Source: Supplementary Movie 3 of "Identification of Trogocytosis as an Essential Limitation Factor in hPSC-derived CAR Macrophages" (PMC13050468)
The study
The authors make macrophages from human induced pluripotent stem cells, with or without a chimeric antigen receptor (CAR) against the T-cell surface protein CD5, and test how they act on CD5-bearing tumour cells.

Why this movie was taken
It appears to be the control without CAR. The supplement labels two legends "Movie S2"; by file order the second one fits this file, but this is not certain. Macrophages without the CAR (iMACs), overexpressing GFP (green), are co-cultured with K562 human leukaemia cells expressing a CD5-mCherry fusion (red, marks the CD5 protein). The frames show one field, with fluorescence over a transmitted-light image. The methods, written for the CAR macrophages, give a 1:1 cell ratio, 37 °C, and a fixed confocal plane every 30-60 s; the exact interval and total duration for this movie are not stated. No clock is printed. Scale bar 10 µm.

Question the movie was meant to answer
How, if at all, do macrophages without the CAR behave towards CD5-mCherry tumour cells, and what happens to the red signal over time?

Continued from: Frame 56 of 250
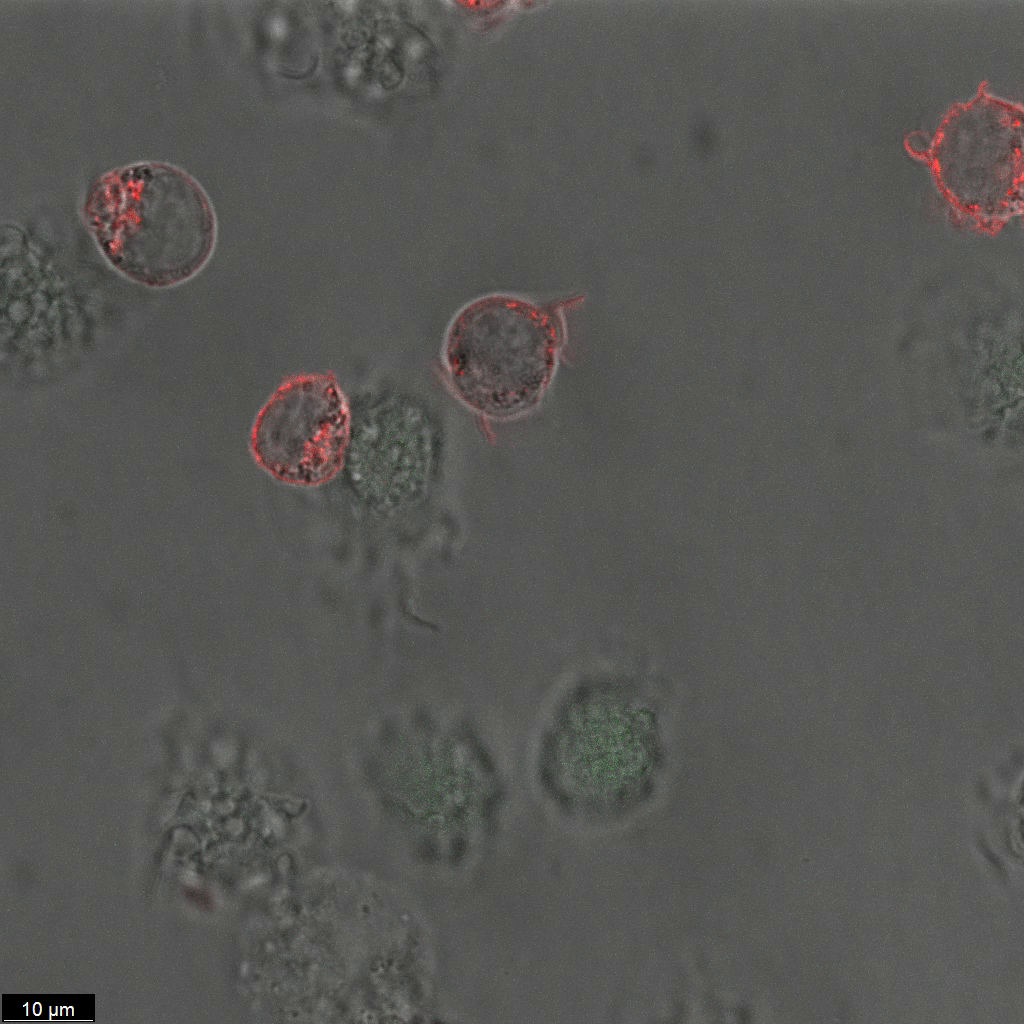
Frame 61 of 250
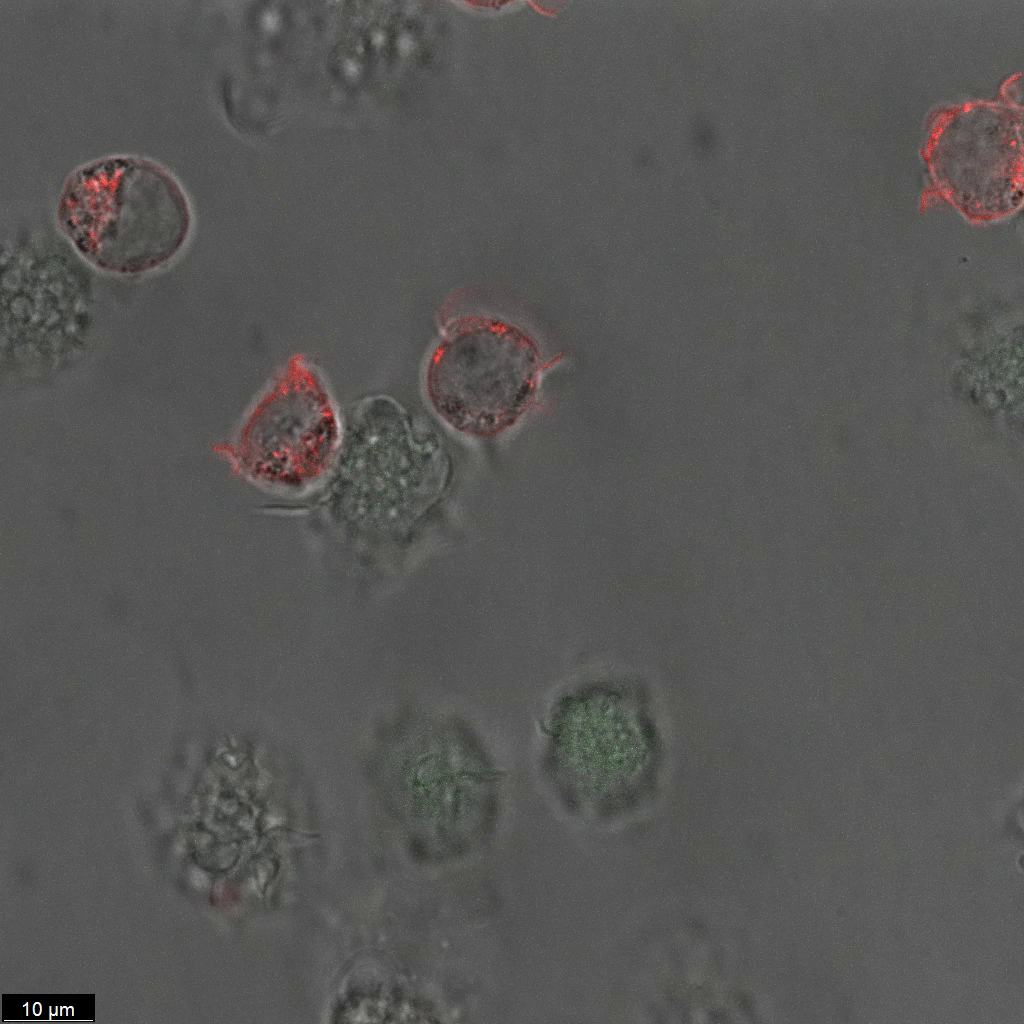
The macrophage without CAR has redirected its ruffling toward its K562 neighbours, but it still does not enclose either. It has put out a clear, curled lobe between the two K562 cells, and the long trailing lobes on its far side are gone. A thin process, about 7 µm long, passes beneath the retained K562 cell but runs straight instead of following its contour, so it looks like probing, or a membrane sheet seen edge-on, rather than a cup arm. A similar process lay there two time points ago and was not seen at the last, which fits repeated probing better than steady cup growth.

The retained K562 cell has become teardrop-shaped, with CD5-mCherry-rich points projecting away from the contact. These are more likely its own actin-driven protrusions than membrane being pulled in. No CD5 fragment is evident in the macrophage.

The released K562 cell has come about 3 µm back, almost to the new lobe, while forming a broad CD5-bearing veil on its opposite side. Its release may therefore be temporary. Another K562 cell moved about as far in a different direction, so the return need not reflect attraction or pulling.

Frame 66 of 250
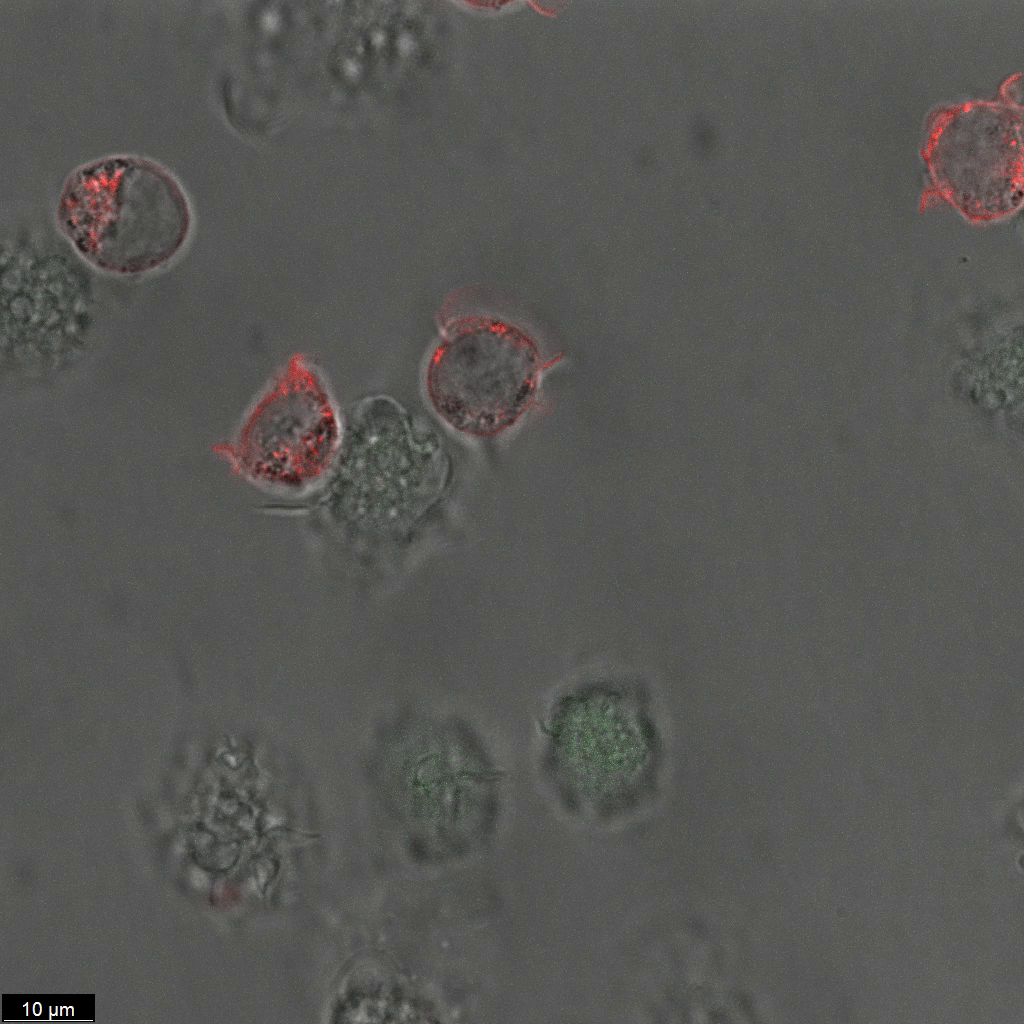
The macrophage without CAR and its K562 neighbours show no change over this interval: the macrophage's lobe still sits between the two K562 cells, its thin straight process has neither bent around the teardrop-shaped cell nor retracted, and no CD5-mCherry piece has entered it. Even the K562 cells' spikes, veil and internal puncta, which differed widely between earlier steps, keep their exact arrangement, so this is again one recorded time point held on screen.

The hold therefore does not show that the macrophage has paused, or that the CD5-bearing points and veil are long-lived. It also leaves open whether the returning K562 cell will re-attach to the lobe. If the thin process is the start of a cup, the macrophage should curve it along the K562 surface at the next step; if it is only probing, it should withdraw or point elsewhere.

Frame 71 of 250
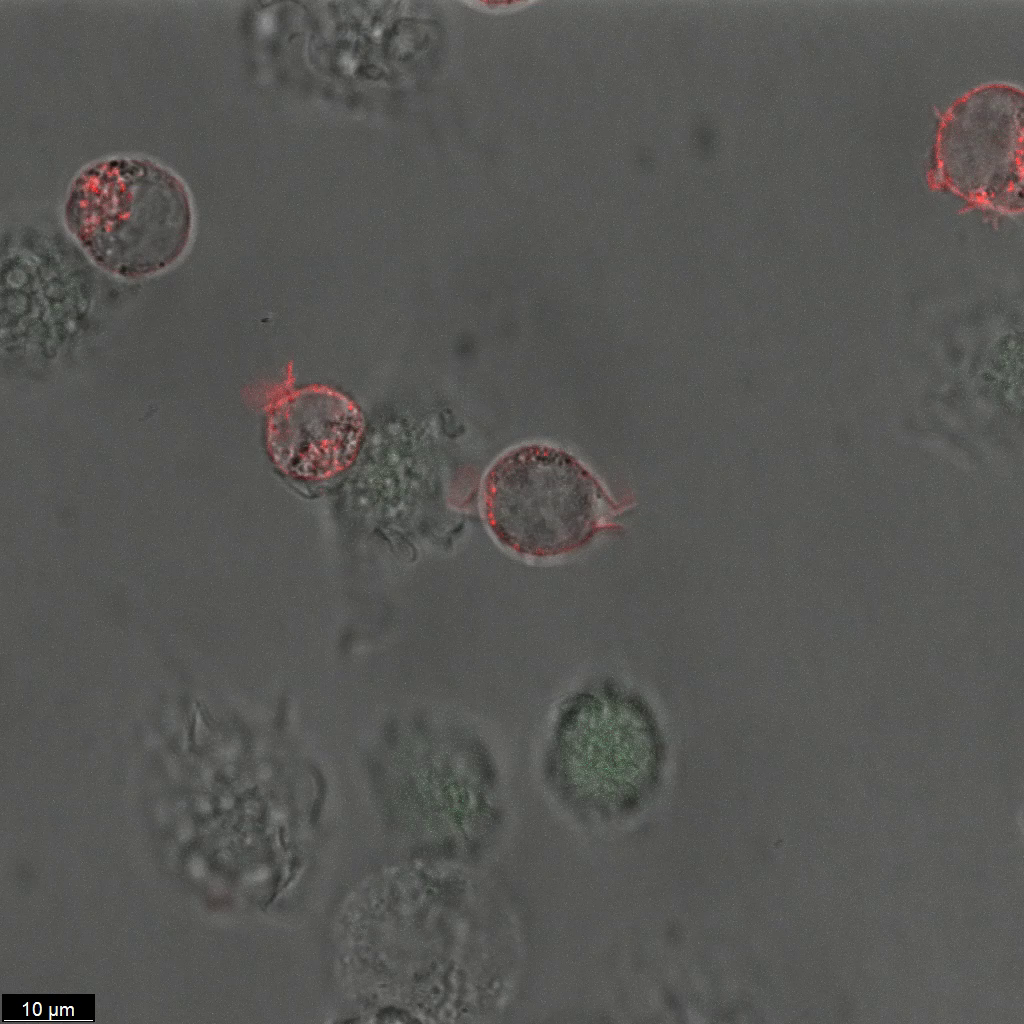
The macrophage without CAR may now be cupping one side of its retained K562 partner: in place of the thin straight process, a fine edge about 7 µm long curves beneath that cell and meets the macrophage. This is what I said a cup arm should do, so it weakens the pure-probing reading. It covers only part of the surface, though, and an edge artefact or a K562 membrane fold with little CD5 remains possible. The K562 cell has rounded up, its CD5-mCherry protrusions now gathered on the side away from the macrophage, and no CD5 piece is visible inside the macrophage.

The other K562 cell, if it is the same one, has swung about 15 µm around the macrophage without binding to the clear lobe, which is gone. Most other cells moved only 1-2 µm, so whole-field drift cannot explain this; rolling, local flow or its own motility could. Its faint CD5-bearing veil now reaches toward the macrophage's edge, perhaps touching it, so the contact seems to be made by the K562 cell.

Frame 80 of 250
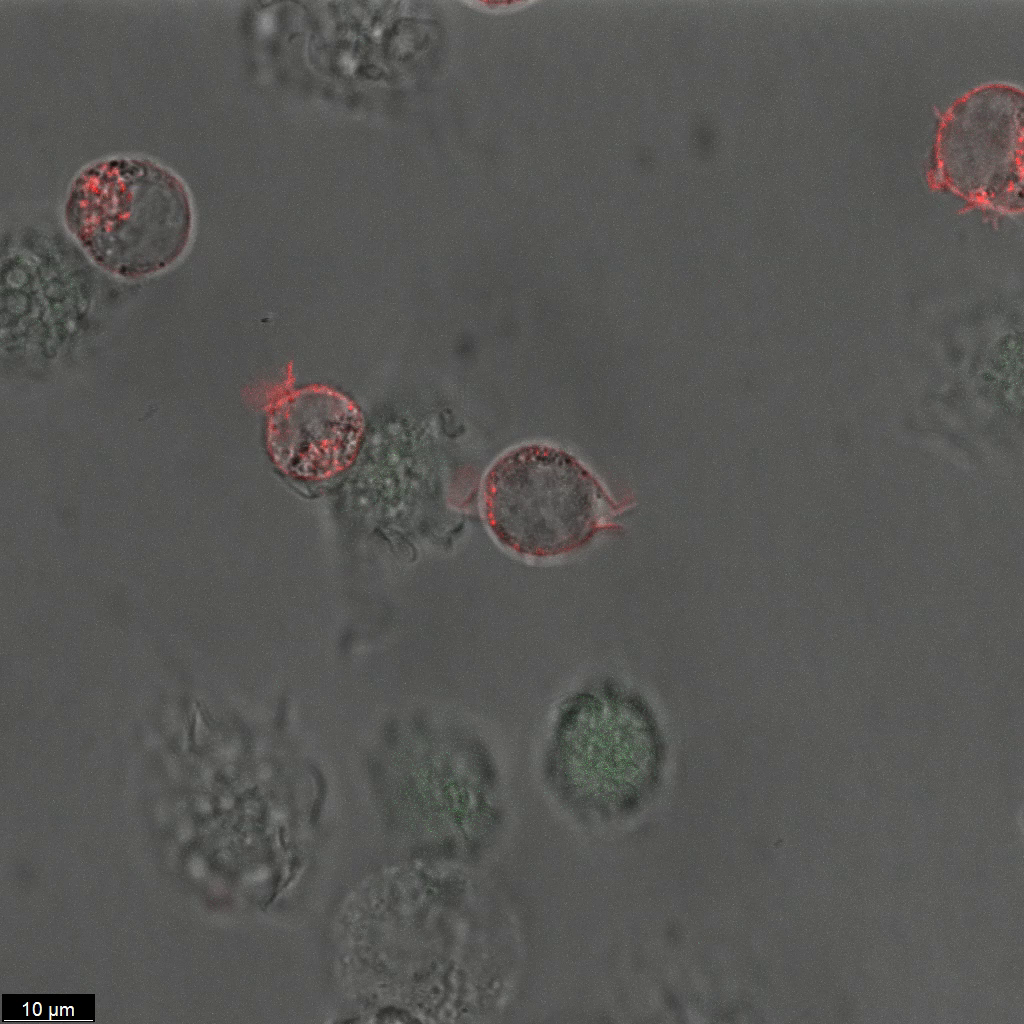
The macrophage without CAR and its K562 neighbours show no change here. The fine curved edge beneath the retained K562 cell has neither advanced nor withdrawn, the second cell's CD5-mCherry veil reaches the same place, and all puncta hold their arrangement, so this is again one recorded time point held on screen. It cannot show that the possible cup has stalled or that the veil's contact is stable.

The held view does show how CD5 is distributed at that one moment. The retained cell's rim has no obvious CD5 build-up or gap where it meets the macrophage, and its strongest surface signal is in the tuft on the far side. A macrophage gripping CD5 might be expected to concentrate it at the contact, so this fits CAR-independent adhesion, though one confocal plane could miss a small cluster. The second cell has bright puncta along its macrophage-facing side, but these may be endosomes just beneath the membrane.

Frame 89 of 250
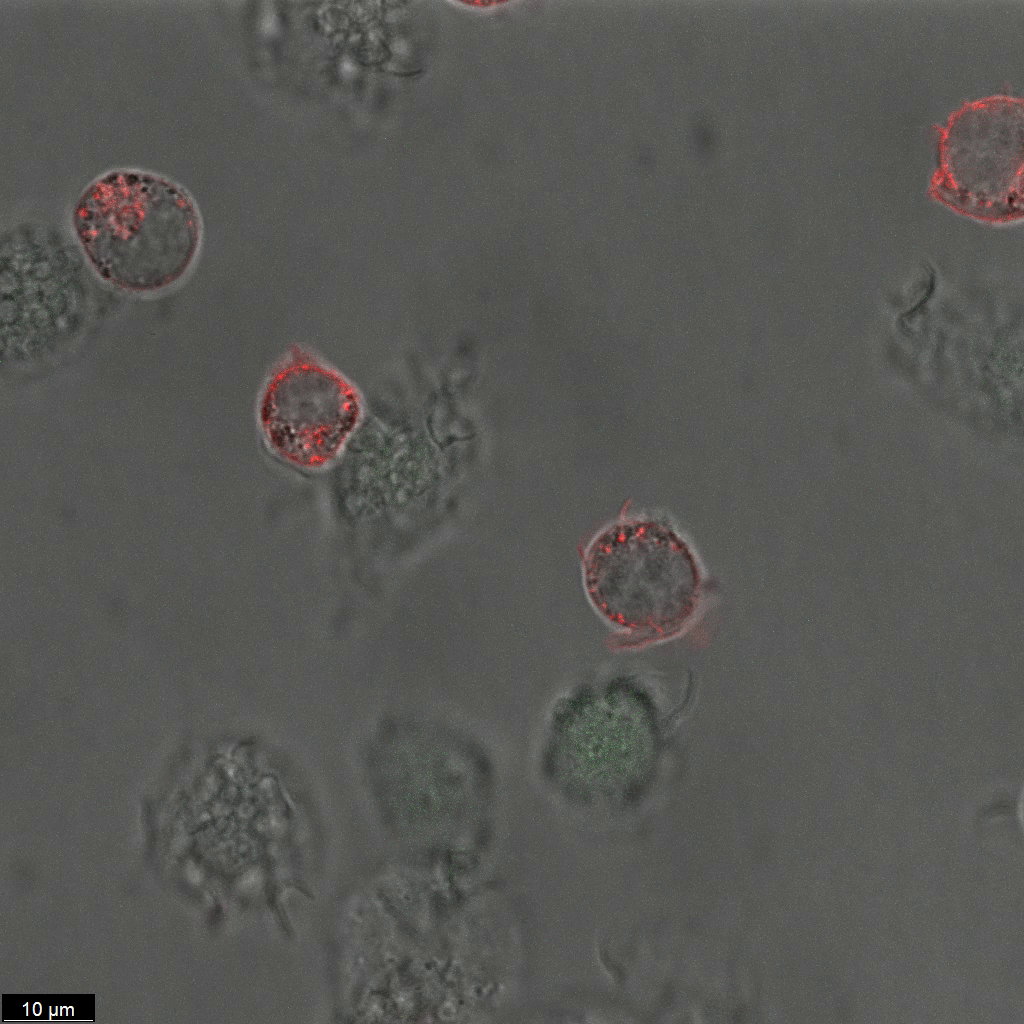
The macrophage without CAR has lost its second K562 contact, if this is the same cell, while its grip on the first has not advanced to engulfment. In one step the second K562 cell moved about 14 µm, in a different direction from its neighbours, so its CD5-mCherry veil made at most a weak, brief attachment. Rolling or local flow seems likelier than crawling. It now lies near the GFP-bright macrophage, which has put out a thin process about 8 µm long, but the two are not clearly touching.

The curved edge beneath the retained K562 cell stays against that cell without lengthening and no longer clearly reaches the macrophage. It is therefore more likely the K562 cell's own fold than a growing cup arm, although a stalled arm remains possible. The macrophage spreads its ruffles on the far side instead. The K562 cell is slightly pointed toward the macrophage, with bright CD5 puncta near that corner; these could be endosomes or local clustering, so the contact is less uniform than before. No CD5 piece has visibly crossed.

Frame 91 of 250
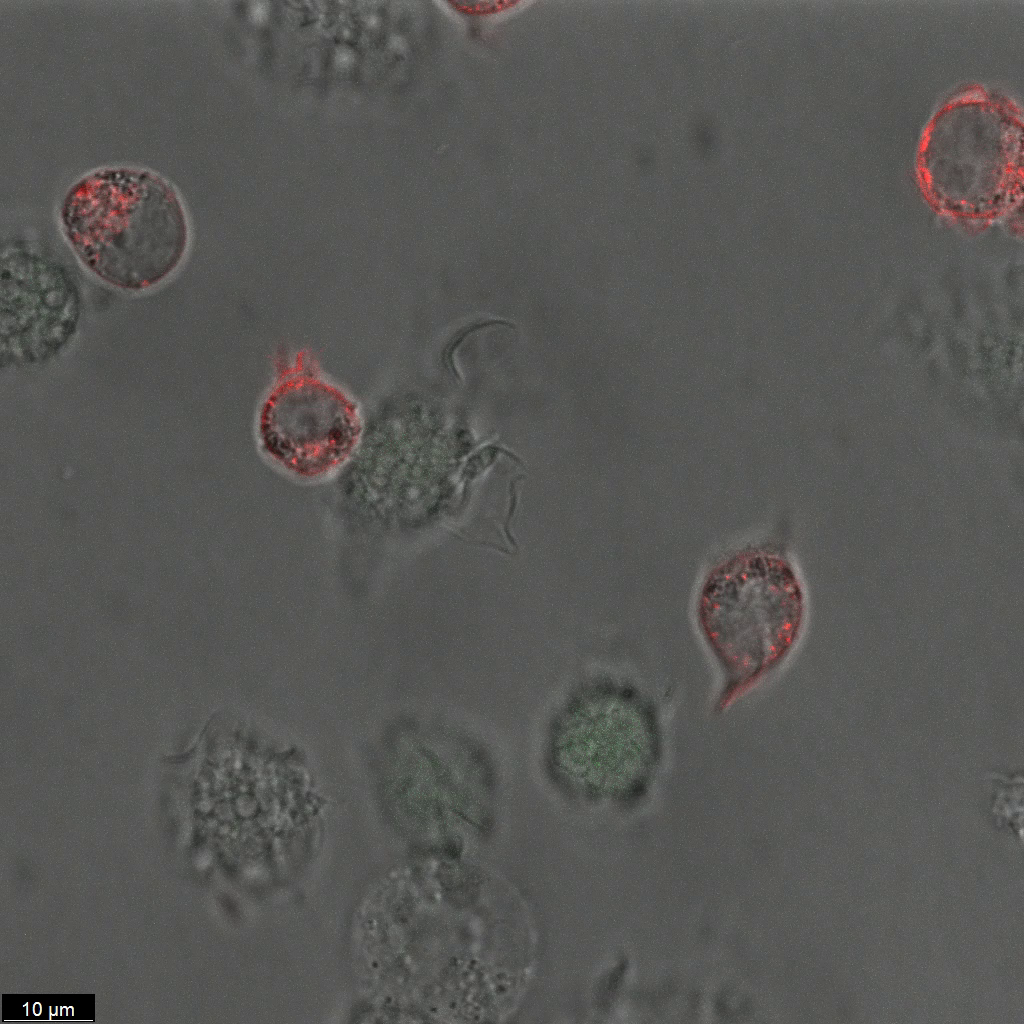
The macrophage without CAR still adheres to its retained K562 partner, but the possible cup has failed to progress: the fine curved edge beneath that cell is no longer visible. Unless it slipped out of focus, it was a transient probe or a K562 fold rather than a committed phagocytic cup. The macrophage instead spreads large, thin, folded sheets on the side facing away, probably actin-driven ruffles. The K562 cell stays whole and has rounded at the contact, while its CD5-mCherry tuft has lengthened on the free side. No CD5 piece is visible inside the macrophage.

The wandering K562 cell, if the same one, has moved another 12 µm or so and become teardrop-shaped, with a CD5-bearing tail. The tail points roughly toward the GFP-bright macrophage but ends about 6 µm short of it, and that macrophage's thin process has largely gone. The cell may be polarising to move, which gives its own motility more weight than I allowed, though a broken tether or flow could also shape it.

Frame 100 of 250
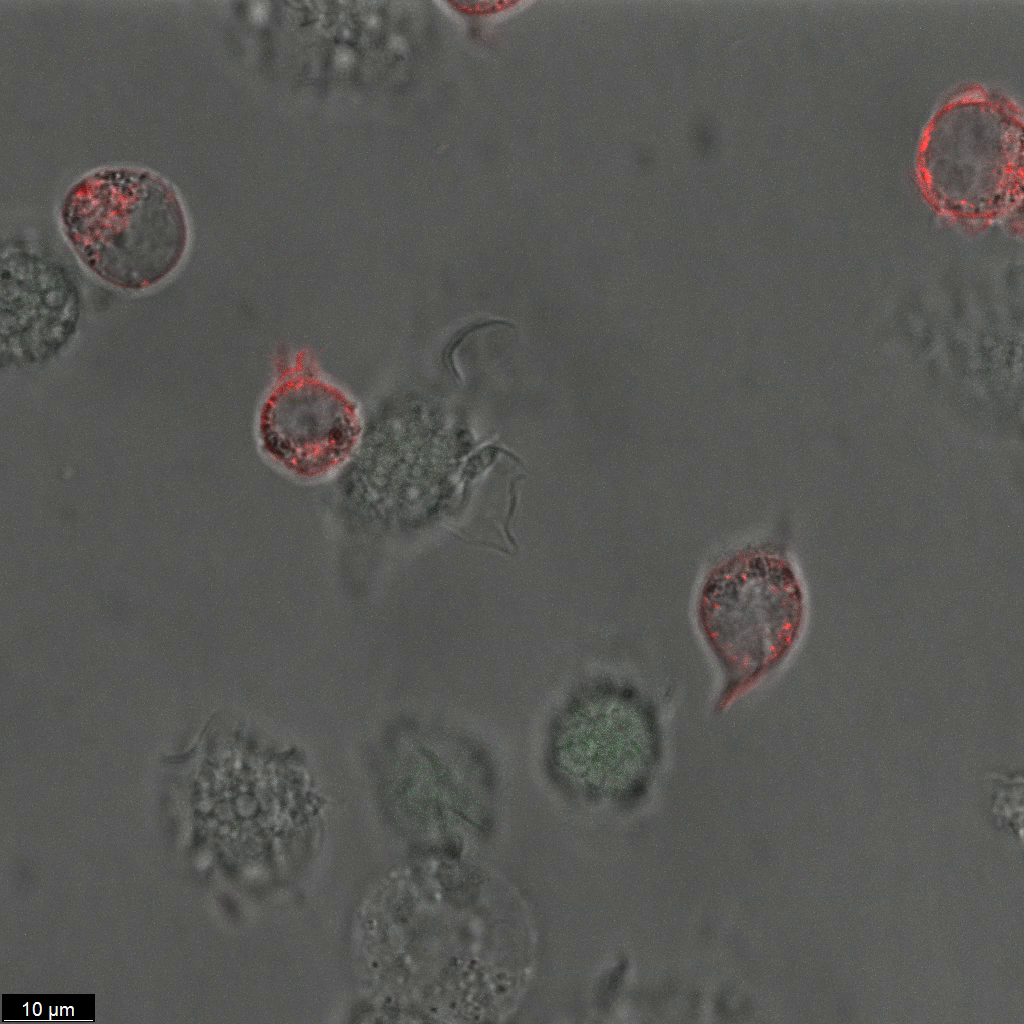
The macrophage without CAR and the K562 cells do nothing new here: the contact with the retained K562 cell, its CD5-mCherry tuft, the macrophage's folded sheets and the wandering cell's tail are all unchanged. Even the CD5 puncta hold their arrangement, so this is almost certainly one recorded time point held on screen. It cannot show whether the failed cup will re-form, or whether the teardrop cell is crawling toward its blunt end or has merely been stretched.

The held view does allow a comparison between K562 cells. The retained cell, pressed against a macrophage, keeps CD5 around most of its rim, whereas the K562 cell near the left-hand macrophage has a weak rim and most of its signal in puncta beside the probable nucleus, without being clearly bound. Internal CD5 therefore does not track macrophage contact in these two cells. It more probably reflects differences in expression, trafficking or focal level than uptake driven by the macrophage.

